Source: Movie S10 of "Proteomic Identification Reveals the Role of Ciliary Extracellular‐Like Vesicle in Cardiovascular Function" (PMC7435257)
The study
The authors list proteins of cELV, vesicle-like swellings of the primary cilium, by proteomics, then lower the expression of selected ones in cells, zebrafish and mice to test what they do.

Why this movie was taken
It is part of the zebrafish work on left-right heart looping. Seven labelled panels: scrambled control (left); top row F11R mRNA, F11R morpholino (MO, knockdown), F11R MO + mRNA (rescue); bottom row the same three for PGRMC2. The rescue mRNA is human. The movie includes drawn schematics of each panel with red arrows labelled blood flow; yellow and green probably mean ventricle and bulbus arteriosus, as in the matching figure. The live frames are greyscale transmitted light, with no fluorescent marker. Panel clocks are in seconds and differ slightly (06:30 to 06:37 in the last frame, probably about 6.3 to 6.4 s). Age (the related figure uses 48 and 72 h after fertilization), frame rate and scale are not stated for this movie.

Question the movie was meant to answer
Where does the heart lie relative to the midline in each group, and does it differ between groups?

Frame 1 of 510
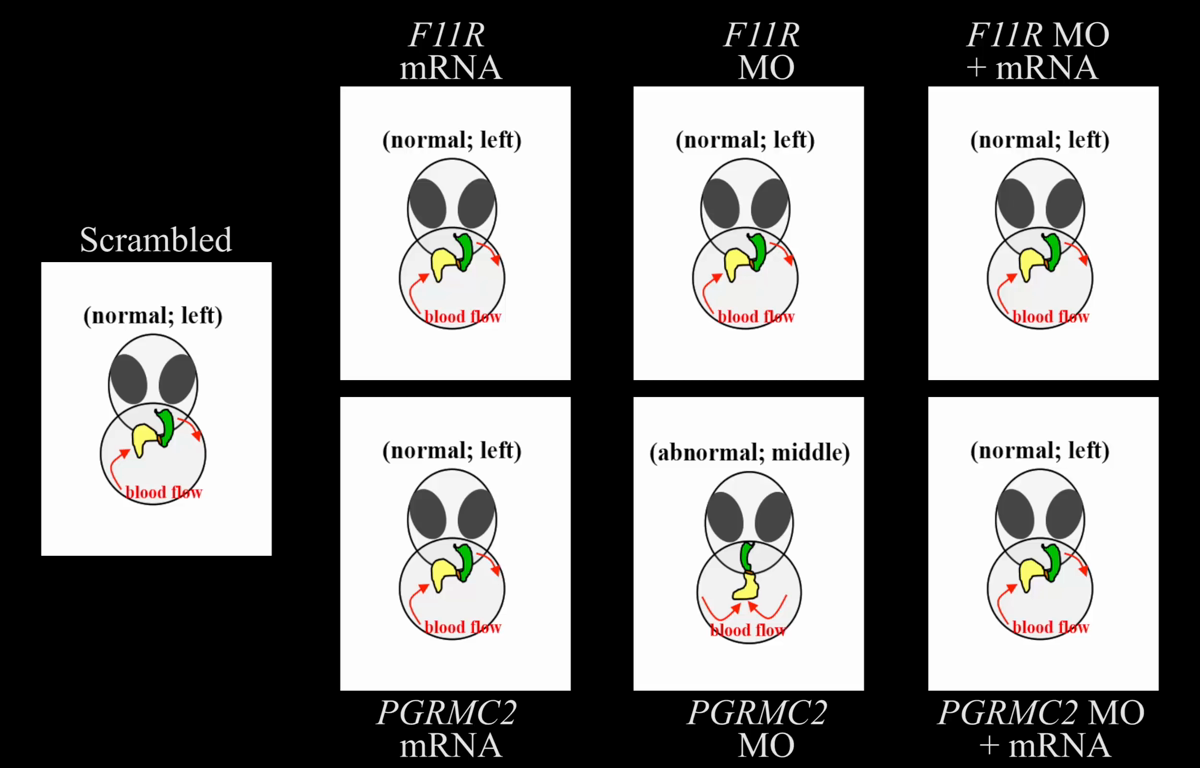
The embryonic zebrafish heart starts as a midline tube, shifts left, then bends so that its chambers lie side by side while it pumps blood from the venous inflow to the arterial outflow. In zebrafish generally, this asymmetry comes from motile cilia in Kupffer's vesicle: their leftward flow leads to Nodal signalling in the left lateral plate mesoderm, which biases how heart cells migrate.

The experiment asks whether two cELV proteins, F11R (a junctional adhesion molecule) and PGRMC2 (a haem-binding membrane protein), are needed for this placement. Morpholinos lower each one, and human mRNA tests whether any defect is specific.

No living heart is visible yet, so beating and flow cannot be judged. The drawings give the authors' scoring: the heart is normal and left in the scrambled control, all three F11R groups, PGRMC2 mRNA and PGRMC2 rescue. Only the PGRMC2 knockdown heart is drawn in the middle, its two parts (probably ventricle and bulbus arteriosus) nearly in line along the body axis and fed by blood from both sides. That would fit a tube that failed to shift and loop, perhaps through lost laterality cues, though impaired heart-cell migration or general developmental delay could look similar.

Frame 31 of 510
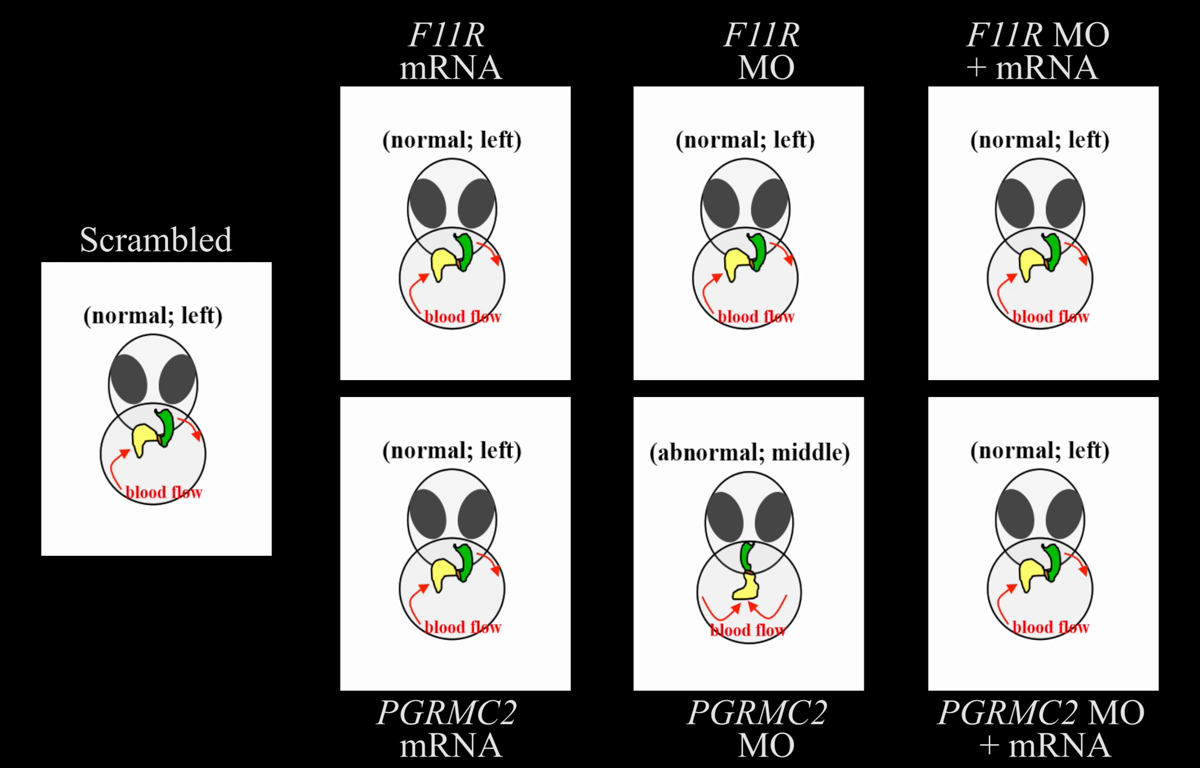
No biological change can be read from this interval: the same drawings stay on screen, so the movie still shows no living heart, heartbeat or moving blood cells. The arrows give the authors' view of the flow route and are not a measurement of it.

The drawings do set up what the live embryos should show. If PGRMC2 is needed for heart placement, the knockdown heart should beat at the midline, while the scrambled and rescue hearts should lie to the left. F11R knockdown hearts, scored as normal, should resemble the control; that would mean either that F11R is dispensable for this step or that the knockdown left enough protein.

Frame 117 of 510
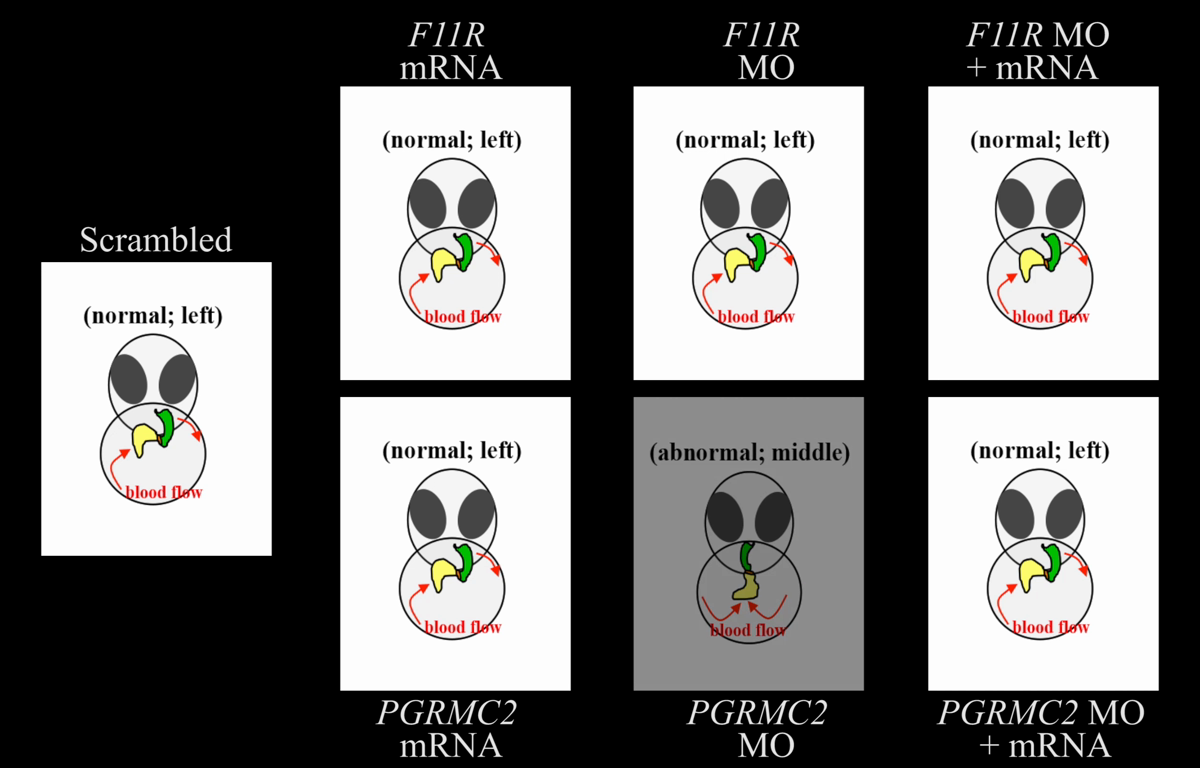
The hearts still cannot be assessed, because every panel remains a drawing. Only the PGRMC2 knockdown panel dims, evenly across drawing and background, which is an editing fade and not a loss of blood flow or a change in tissue.

The knockdown drawing does raise a point to test once living embryos appear. In zebrafish generally, paired common cardinal veins carry blood across both sides of the yolk to the heart's venous end, so inflow from two sides is not by itself a defect. The stronger evidence for failed placement would be a beating heart that stays on the midline with its chambers in line, in an embryo whose eyes and head match the control's stage. If those also looked younger, general delay would become the likelier explanation.

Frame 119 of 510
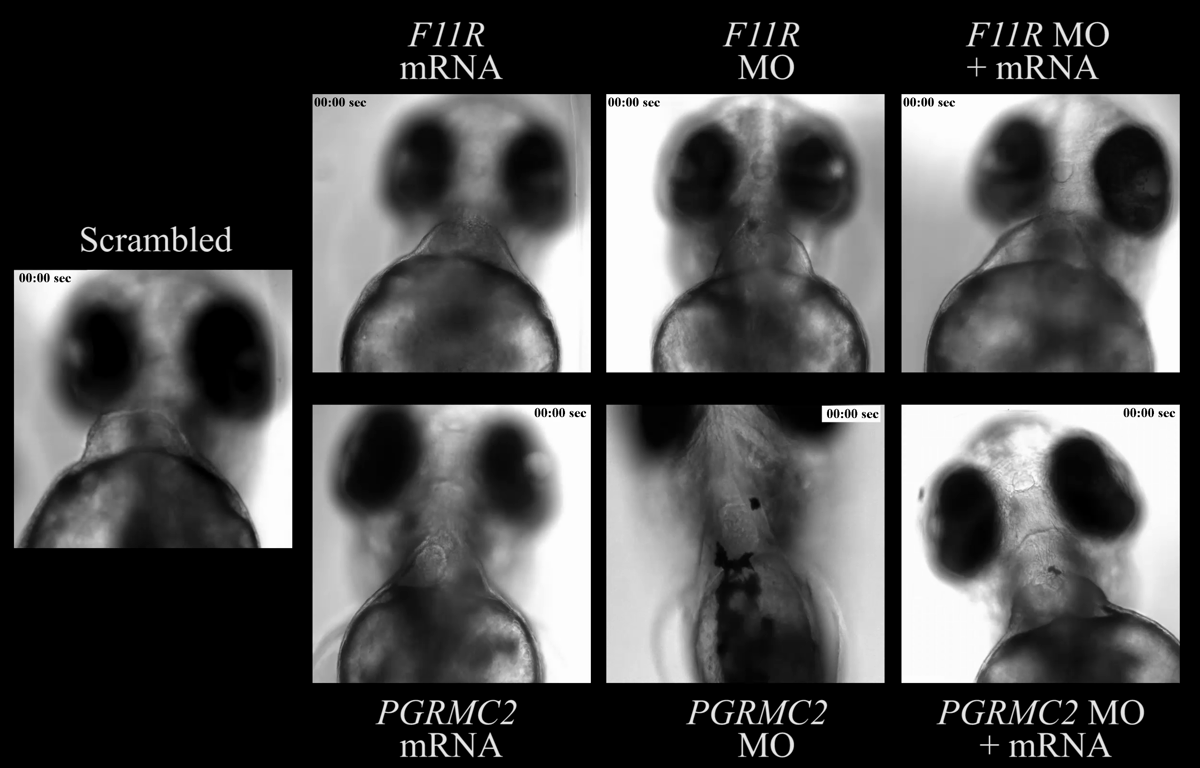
The living embryos are now on view, and each should hold its heart in the pericardial region between head and yolk. All clocks read 00:00 and nothing visibly moves between the first two live frames, so neither contraction nor blood flow can be judged yet.

In the PGRMC2 mRNA embryo, a rounded, textured structure just ahead of the yolk is probably a heart chamber. A paler rounded structure near the midline of the PGRMC2 knockdown may be its heart, which would fit the authors' "middle" score, but only rhythmic wall movement would confirm it.

All the embryos have darkly pigmented eyes, which argues against gross delay. The knockdown's head is mostly out of view, so the stage comparison I proposed is limited. Its narrower yolk and large melanophores could instead reflect an older embryo or a different viewing angle. The tilt of some embryos, such as the PGRMC2 rescue, means sidedness must be judged against each body's own midline.

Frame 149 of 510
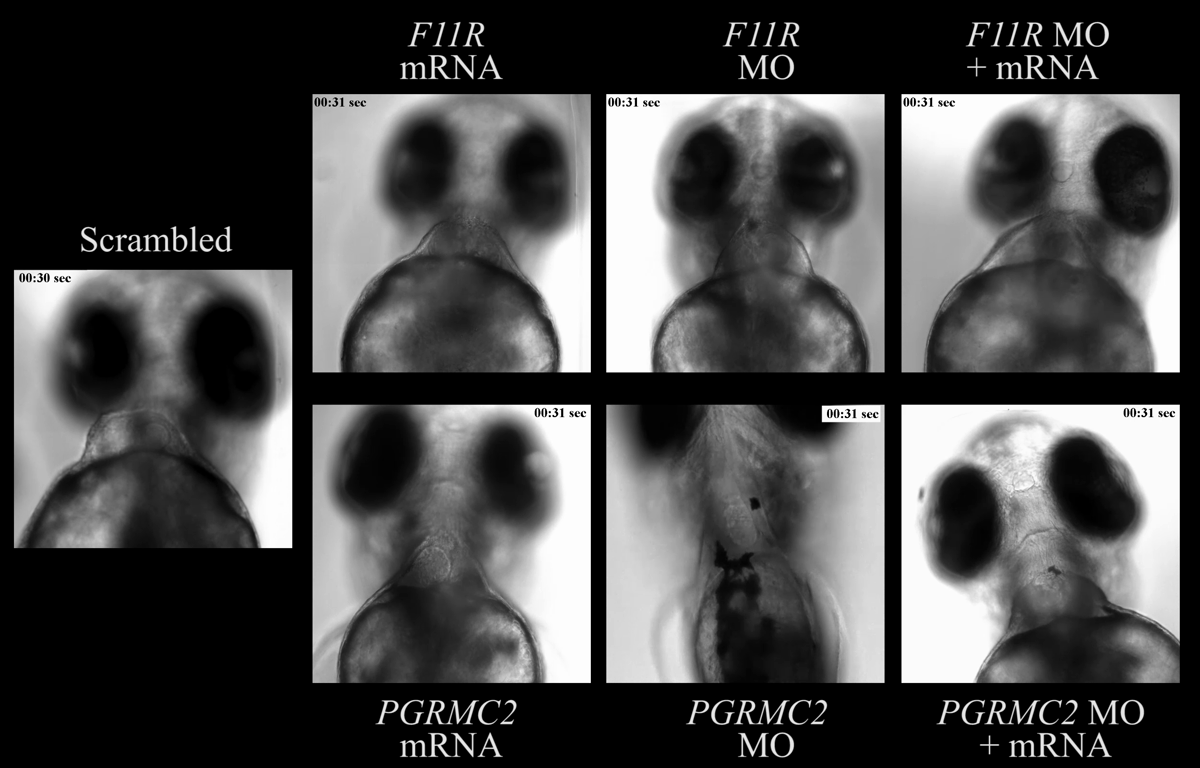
All seven hearts, the F11R ones included, are beating, and each completes roughly one and a half to two and a half beats here. In the scrambled control, two chambers lie side by side across the body axis and take turns: as one clears, the other's wall swings outward, then draws into a small ring while the first darkens again. Such alternation is what an atrium and ventricle passing blood along would produce. F11R mRNA, F11R knockdown and F11R rescue show the same paired, alternating chambers, so lowering F11R has not stopped the beat or left a single unlooped tube in this embryo.

In the PGRMC2 knockdown, the pale midline oval narrows by about a quarter of its width, widens abruptly and narrows again, while the pigment cells beside it stay still. It is therefore heart muscle, and lies lengthwise along the body axis.

The clock advances 60 counts per second, making this 0.5 s, but that implies over three beats per second even in the control. Zebrafish at this age usually manage a little over two (PMC13498993), so the clock probably runs fast.

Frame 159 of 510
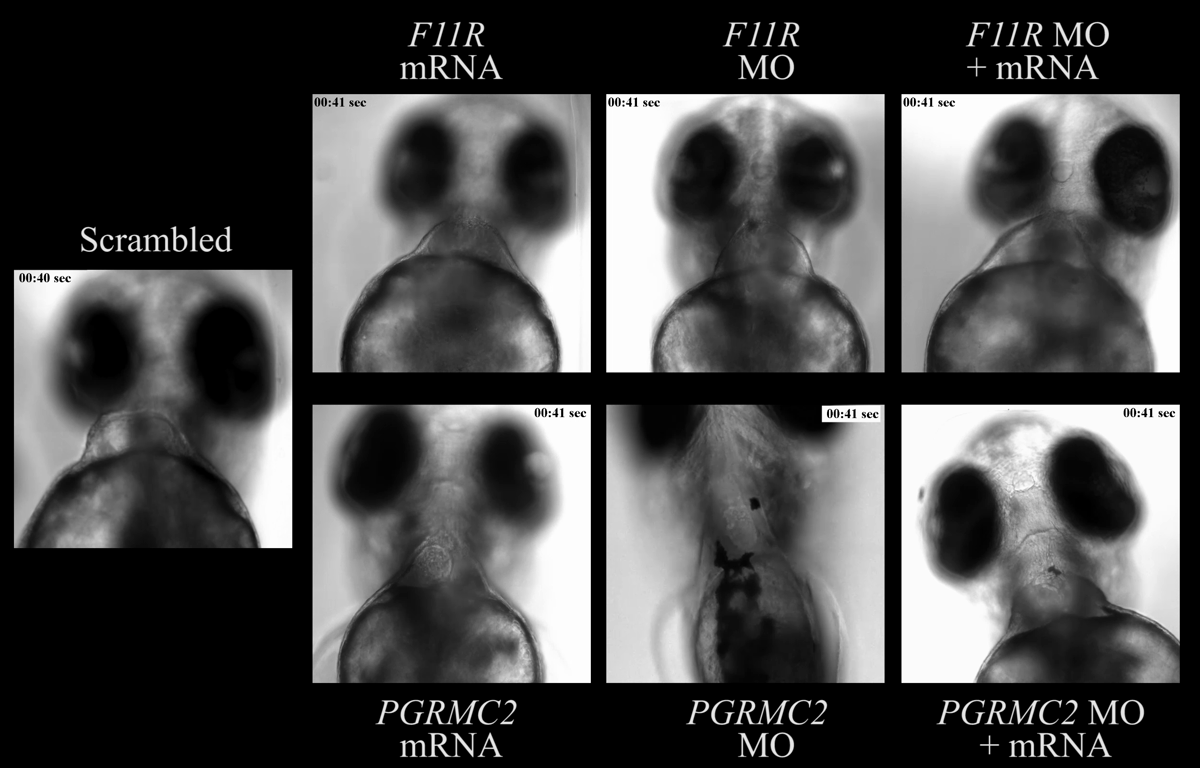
The hearts go through a little over half to nearly a whole beat in these 10 clock counts (about 0.17 s by the clock), and the two fastest show both halves of the cycle. The round chamber of the PGRMC2 mRNA embryo draws in to a compact ring and then widens abruptly. As it narrows, a small patch at its tailward edge becomes clearer, perhaps part of the other chamber.

The PGRMC2 knockdown's oval starts narrow, widens suddenly and is narrowing again by the end. Slow narrowing followed by sudden widening is what a ventricle would show if it squeezes steadily and is then filled by a quick atrial push. The oval's mottled, mesh-like surface supports ventricle, since zebrafish form muscular ridges mainly there, from about 60 hours (PMC5477525). A heart lying in the middle can thus still contract, separating placement from contractility.

In the scrambled control, one chamber clears abruptly and begins to darken, while its neighbour widens.

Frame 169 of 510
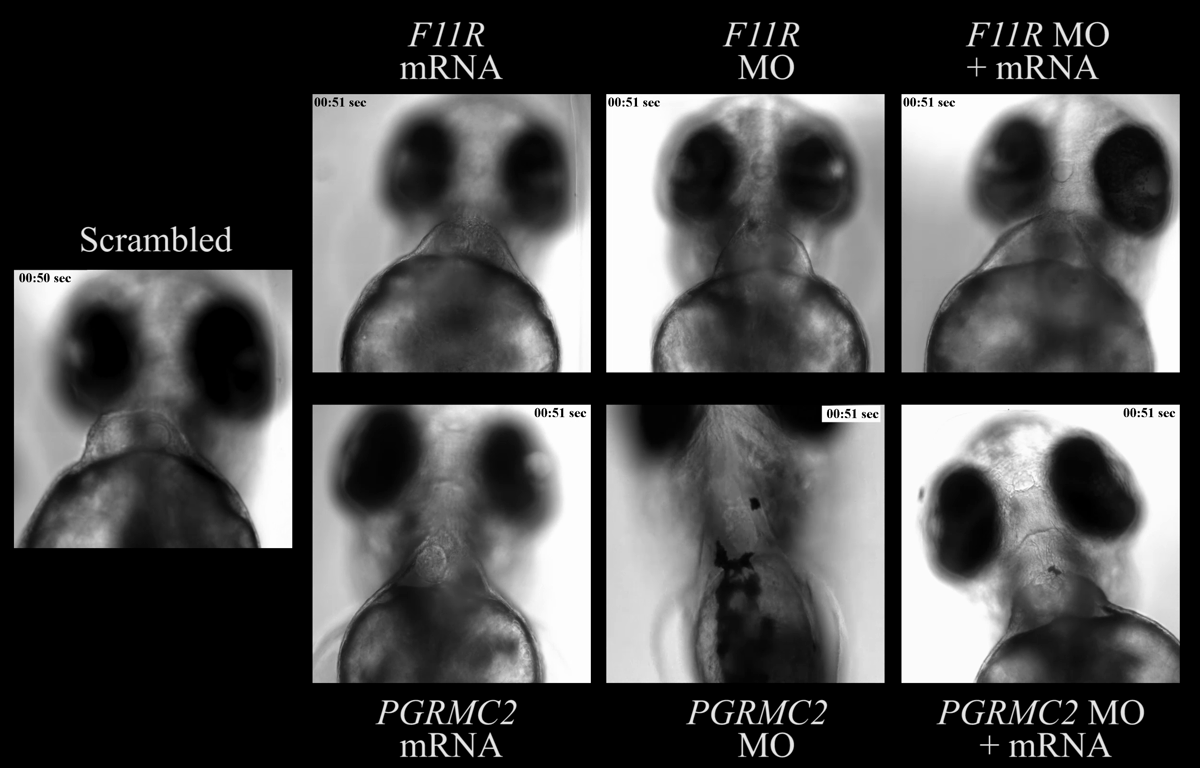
The beating embryos are not in step, as expected when each heart has its own pacemaker. Over another 10 clock counts, the PGRMC2 mRNA chamber fills to its widest early on and then tightens steadily into a compact ring, the squeezing half of its cycle. The PGRMC2 knockdown's oval finishes narrowing, springs wide again and starts the next squeeze, so its contraction has now repeated several times at the midline and no longer depends on one ambiguous change of focus.

In the knockdown, a smooth pale band continues forward from the oval toward the head. It brightens late in each squeeze and dims after the oval refills, which fits an outflow tract, probably the bulbus arteriosus, receiving the ejected blood. That would place ventricle and outflow in line along the body axis, as the authors drew.

The scrambled control's paired chambers continue to alternate, the one that cleared now darkening as it refills. In the PGRMC2 rescue, the round pale patch near the pigment cell changes outline as its wall moves beneath the skin.

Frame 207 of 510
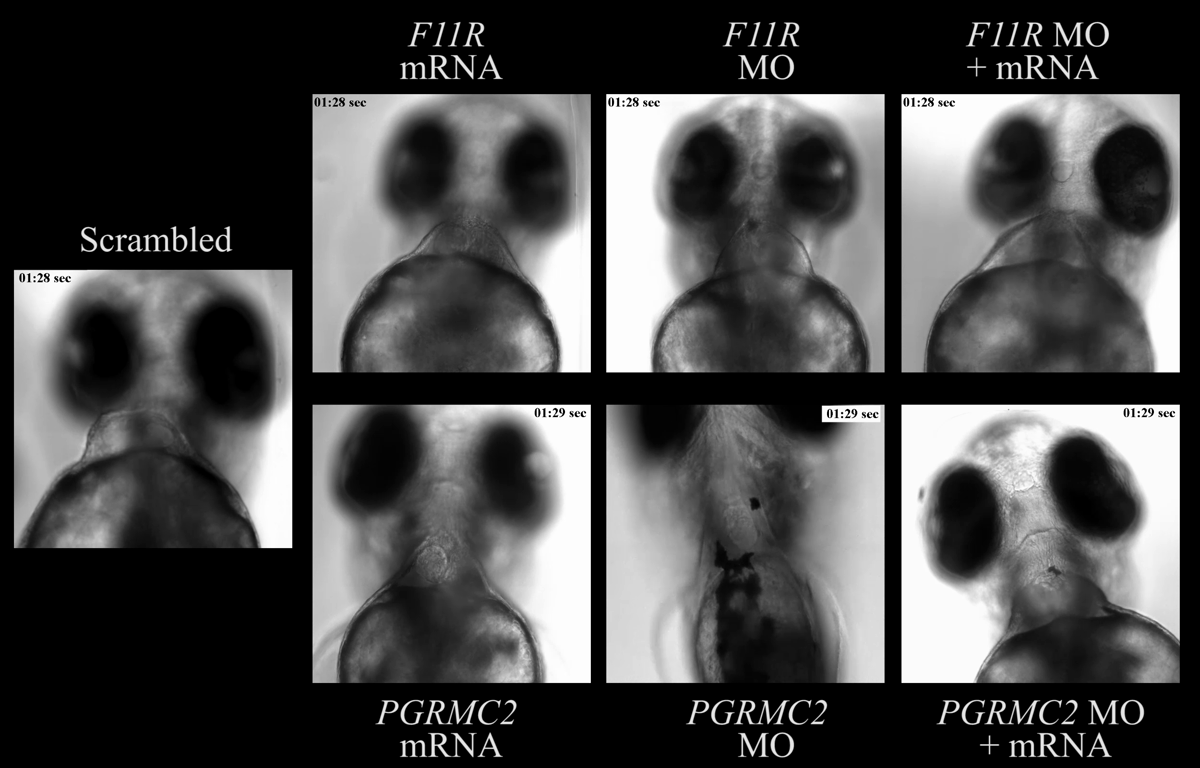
The hearts beat two to three times here without changing place: the PGRMC2 knockdown widens three times, while the rescue and control complete little more than two beats. The knockdown embryo therefore has the faster pacemaker of these three, so lowering PGRMC2 has not slowed its rhythm. One embryo per group cannot say whether the treatment, age or temperature sets that rate.

In the PGRMC2 rescue, the round pale chamber near the pigment cell narrows and abruptly widens, and a darker area beside it, toward the flank, moves out of step with it. Two areas moving in turn side by side suggest atrium and ventricle lying next to each other, unlike the lengthwise heart of the knockdown. The rescue's tilt makes its exact midline hard to set.

The interval is 38 frames, or about 0.6 s by the clock. The F11R hearts keep their paired, alternating chambers.

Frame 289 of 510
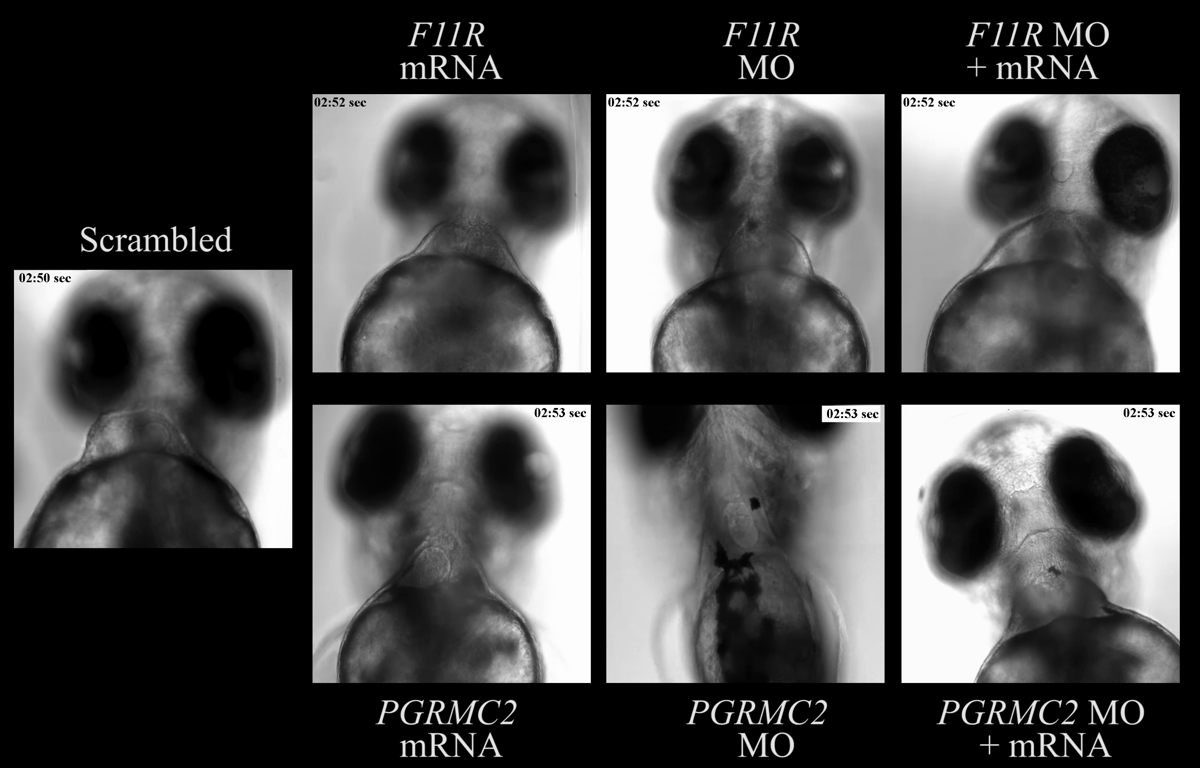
The hearts keep beating in fixed positions, so differences between groups lie in where each heart settled during development. Zebrafish hearts jog left at about 24 hours and loop at about 36 hours (PMC3931453), long before these few beats. Over about 1.4 s by the clock, the PGRMC2 knockdown beats seven times, the rescue five and the control between four and five, each evenly, so no arrhythmia or block is seen.

Placement depends on early cell migration and looping, whereas rhythm comes from the muscle's own pacemaker, so one can fail without the other.

Midline position alone separates the groups poorly, because the round PGRMC2 mRNA chamber also beats close to the point between the eyes. Arrangement separates them better: control and F11R hearts spread across the body axis as two chambers, while the knockdown's beating tissue, oval plus forward band, is about 1.7 times longer than wide along it. An atrium hidden beneath the knockdown's ventricle cannot be excluded.

